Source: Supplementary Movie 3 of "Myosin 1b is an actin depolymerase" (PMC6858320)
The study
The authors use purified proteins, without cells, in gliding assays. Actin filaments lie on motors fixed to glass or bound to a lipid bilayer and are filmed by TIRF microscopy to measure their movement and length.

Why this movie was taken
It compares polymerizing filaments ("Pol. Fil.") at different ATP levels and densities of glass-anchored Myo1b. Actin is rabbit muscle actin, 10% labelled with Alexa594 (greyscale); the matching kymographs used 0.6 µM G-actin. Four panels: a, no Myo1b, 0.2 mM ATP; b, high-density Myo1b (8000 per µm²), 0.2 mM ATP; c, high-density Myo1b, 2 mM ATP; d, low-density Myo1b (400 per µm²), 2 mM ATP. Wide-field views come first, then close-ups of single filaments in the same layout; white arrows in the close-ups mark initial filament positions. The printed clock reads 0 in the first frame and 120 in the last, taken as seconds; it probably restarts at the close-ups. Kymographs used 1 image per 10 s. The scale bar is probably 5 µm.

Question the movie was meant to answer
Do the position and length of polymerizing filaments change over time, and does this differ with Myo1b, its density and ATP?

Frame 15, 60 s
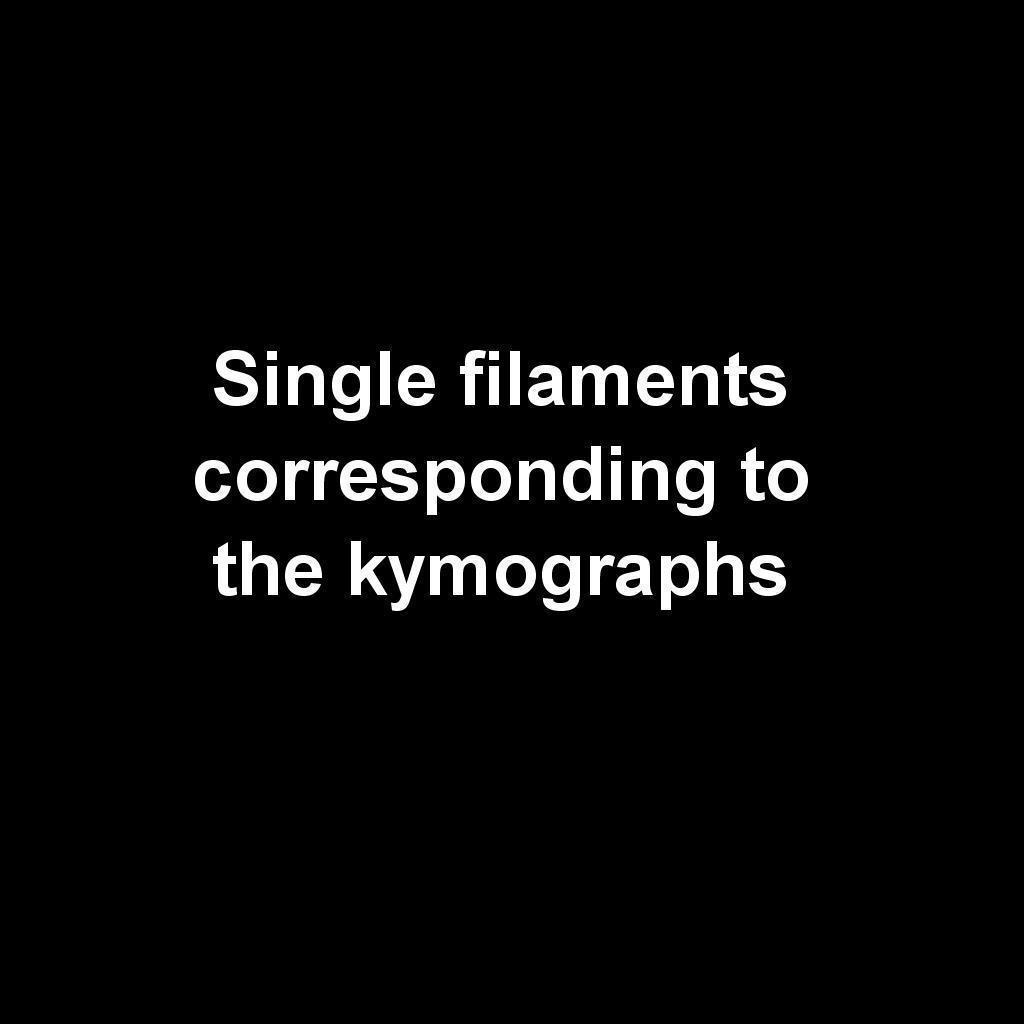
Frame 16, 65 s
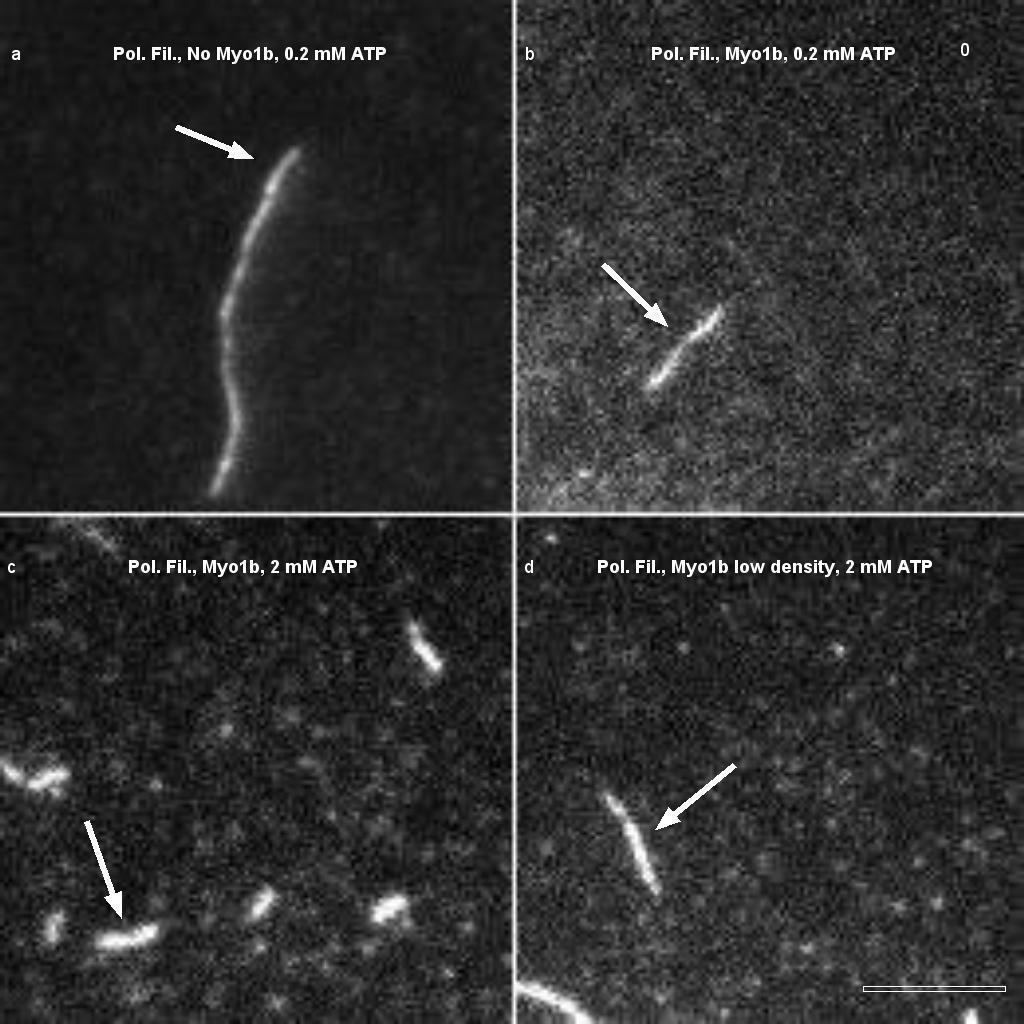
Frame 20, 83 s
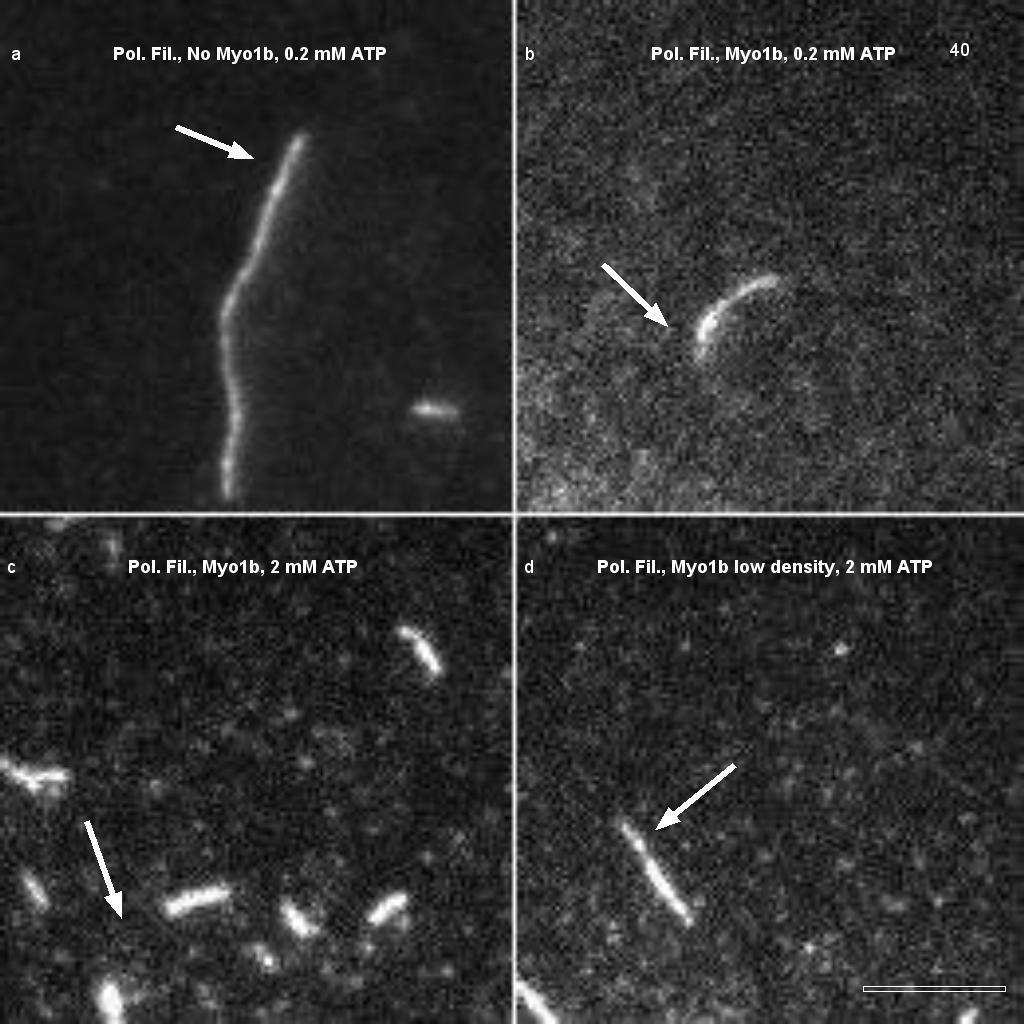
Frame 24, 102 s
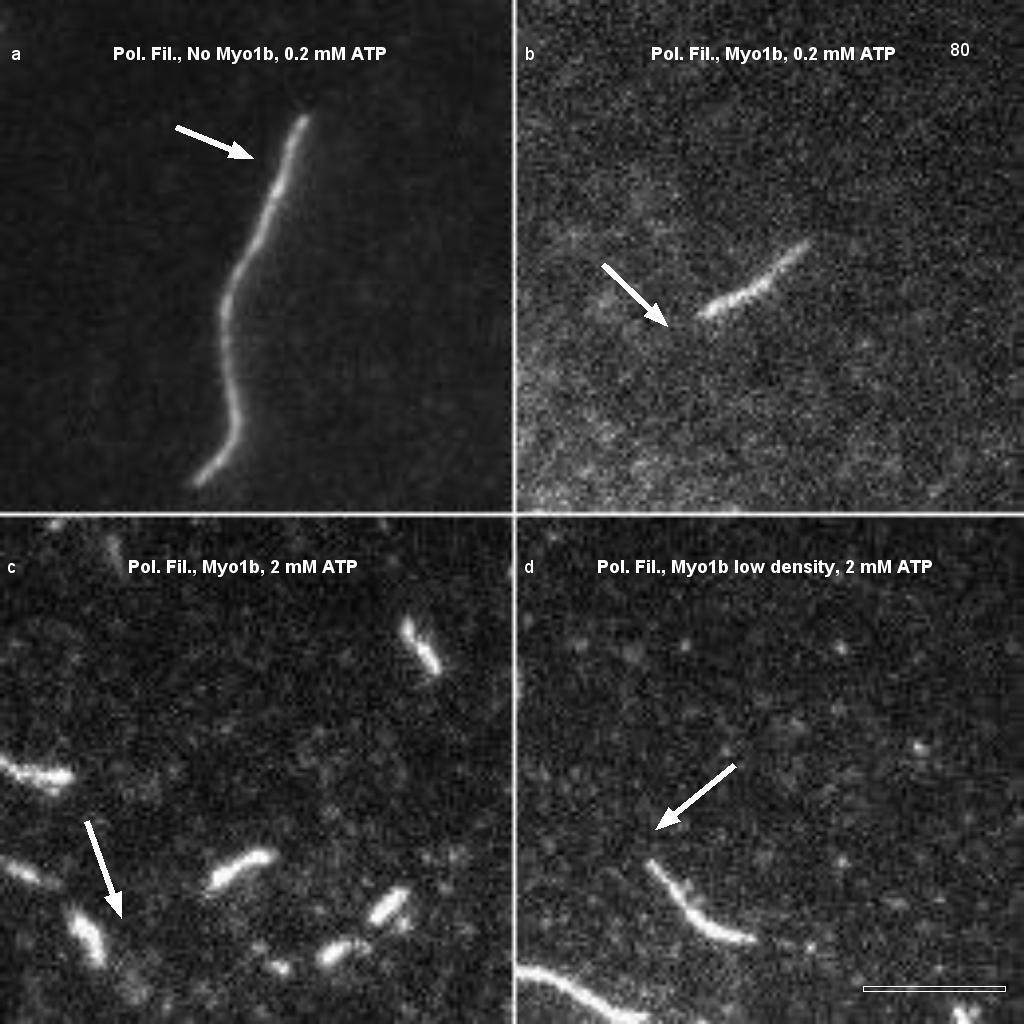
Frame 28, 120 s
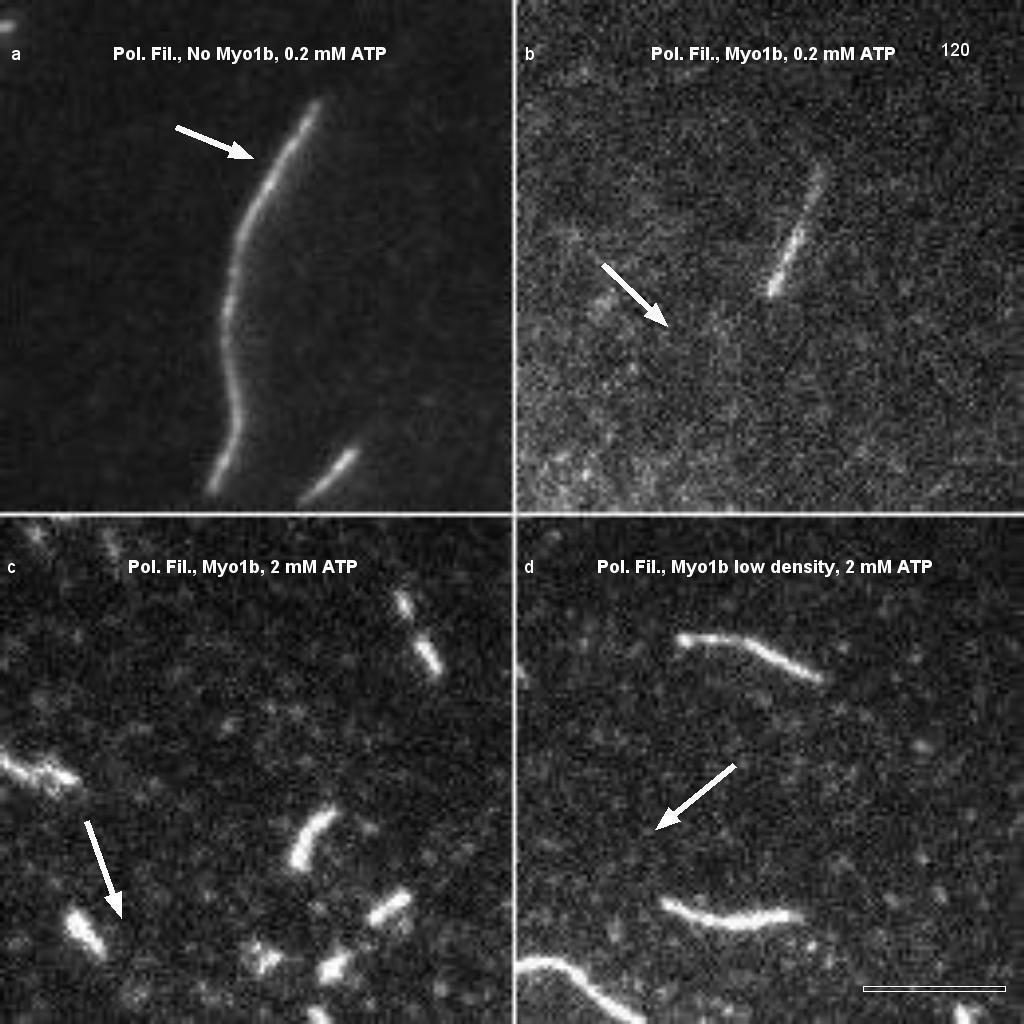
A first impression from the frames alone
Filaments that hardly slide on dense Myo1b at 2 mM ATP also fail to grow. Seen: one short neighbour stays in the same place for the whole 120 s on the printed clock while the marked filament glides several micrometres toward it. By eye it goes from about 1.4 to 1.7 µm, if the bar is 5 µm. A second neighbour keeps its lower end fixed and gains about 0.3 µm over 80 s, before it splits. Free barbed-end growth at 0.6 µM actin should have added about 1.2-1.8 µm over these times, roughly doubling the short one. Inference: low net elongation here does not need net gliding. Either bound heads affect the barbed end even when the filament is pinned, or something shared by the whole sample (less free actin, a surface block) slows every filament. The marked glider alone cannot separate these.

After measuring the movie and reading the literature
Actin that barely glides also grows slowly
In one crowded field with dense myosin 1b, all 20 well-isolated actin filaments that barely moved grew slower than the rate published for gliding ones, and about as slowly as the gliders beside them, but whether the motor or a shortage of free actin is the cause was not tested.

What cannot be tested here comes first: free actin was not measured and no chamber holds both active and inactive motors, so the cause stays open.

Myosin 1b is a membrane-linked motor. The source paper reports that actin filaments sliding over it grow more slowly because subunits leave the barbed end sooner. The first reader noticed that two filaments that were not travelling also hardly grew.

That is seen. The short neighbour's centroid shifts 0.04 µm in 120 s while it lengthens from 1.42 to 1.76 µm; the pivoting one goes from 1.91 to 2.35 µm in 90 s before it breaks; the marked glider travels 7.3 µm and grows no faster (2.1 ± 0.6 nm/s). All grow, slowly.

Across the wide field, 20 of 20 strictly selected slow filaments and 11 of 11 faster ones grow below 8.4 nm/s, the paper's rate for gliders. Means are 2.4 and 1.5 nm/s; the difference is 0.9, CI -0.9 to 2.6. The method reads 9-14 nm/s on inactivated Myo1b and zero on stabilised filaments. One result goes the other way: in the loosest selection the slowest filaments outgrow the fastest by 2.9 nm/s (CI 0.2-5.8), the direction a sliding-dependent effect predicts.

Movie 1 supplies an independent dense-motor field at 1.2 µM actin. There slow filaments grow well, 14.5 nm/s (n=10), against 15.5 in gliders (n=7). So 'non-movers hardly grow' is not general. What recurs is that slow filaments do not clearly outgrow gliders. The paper's rise in subunit loss equals 4.9 nm/s at any actin concentration (my arithmetic); the strict sets exclude a gap that large, the looser sets do not.

Two readings remain. The very low rate in panel c is best explained by something shared by that crowded sample, such as low free actin (about 55%): it has about 700 µm of filament against 190-250 elsewhere, and growth is well below the paper's own value for gliders. Against this, growth does not fall during the movie, and surface filaments alone hold too little actin. The alternative, active heads acting at the end without net sliding (about 30%), fits the inactivated-motor control.

Movie 4 is a crop of the same recording, so slow growth of non-sliders has no independent repeat. The paper selected only filaments over 20 pixels moving directionally throughout, and Figs 1-3 and Supp Figs 1-2 plot no non-sliders. The nearest other paper opened, on tethering proteins, does not test active myosin-1. The decisive test is non-sliding filaments on active and inactive Myo1b with measured free actin.

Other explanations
(1) Active Myo1b heads act on the barbed end without net sliding (about 30%). For: the paper's k_off rise (3.2 against 1.4 subunits/s) is 4.9 nm/s at any actin concentration, so non-sliders that escaped it should outgrow full-speed gliders by about that much; strict panel-c difference 0.9 (upper limit 2.6) and Movie 1b -1.0 (upper limit 1.6) exclude it. Inactivated Myo1b does not slow growth (Table S2). Against: the loosest panel-c set gives +2.9 (0.2-5.8); a Movie 1b cut without the length filter allows up to 5.2; few panel-c gliders reach full speed, so a smaller difference could be expected; the motor effect may be absent from both groups in a given sample. (2) Slow filaments are a selected subset with blocked or stuck ends (about 10%). For: short (median 1.5 against 2.0 µm). Against: gliders are equally slow, and slow filaments grow well in Movie 1b. (3) Measurement artefact (about 5%). For: growth in Movie 1b (about 15 nm/s) and in the marked glider is below the paper's figures, so my lengths may read low. Against: synthetic test, and 9-14 nm/s recovered in Movie 5.

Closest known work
Nearest, opened: PMC6858320 (source). Same: slower barbed-end growth on active Myo1b, none on inactivated. New here: growth of filaments that do not slide, and growth against speed within a field. PMC4375888 (opened, passages): side-binding tethers without net sliding alter barbed-end rates (filamin, alpha-actinin, VASP); inactive NEM-myosin II leaves active-phase rates normal, with pausing dependent on its density. Same idea, but no active myosin-1. PMC7522023 (opened, passages): Myo1b gliding on branched actin; no growth of non-sliding filaments in the passages read. PMC7948409 (abstract only): myosin and gelsolin fragmentation, not elongation.

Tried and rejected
Automatic following of marked filaments in close-ups a and b failed and is not used; close-up d is noisy. The seed at 238,463 in Movie 5 switched objects and is dropped. The close-up could not be located in the wide field (best correlation 0.42), so it may be another field or time. Movie 4 rejected as independent. Close-up filaments N2 (0.6 ± 2.0 nm/s), L (2.6 ± 1.1) and B (-1.2 ± 1.2) were too noisy or partly out of frame to decide anything. In Movie 1b a lower detection threshold adds several non-growing objects under 1.4 µm among the slow ones, probably specks; the higher threshold was used, leaving one (1.1 µm). The length filter in Movie 1b was chosen after seeing these. Its subset under 5 nm/s has only 3 filaments (12.2 against 15.5 nm/s). A check returned nothing and was rerun as a check. Total-length output in a check was corrupted and is ignored.

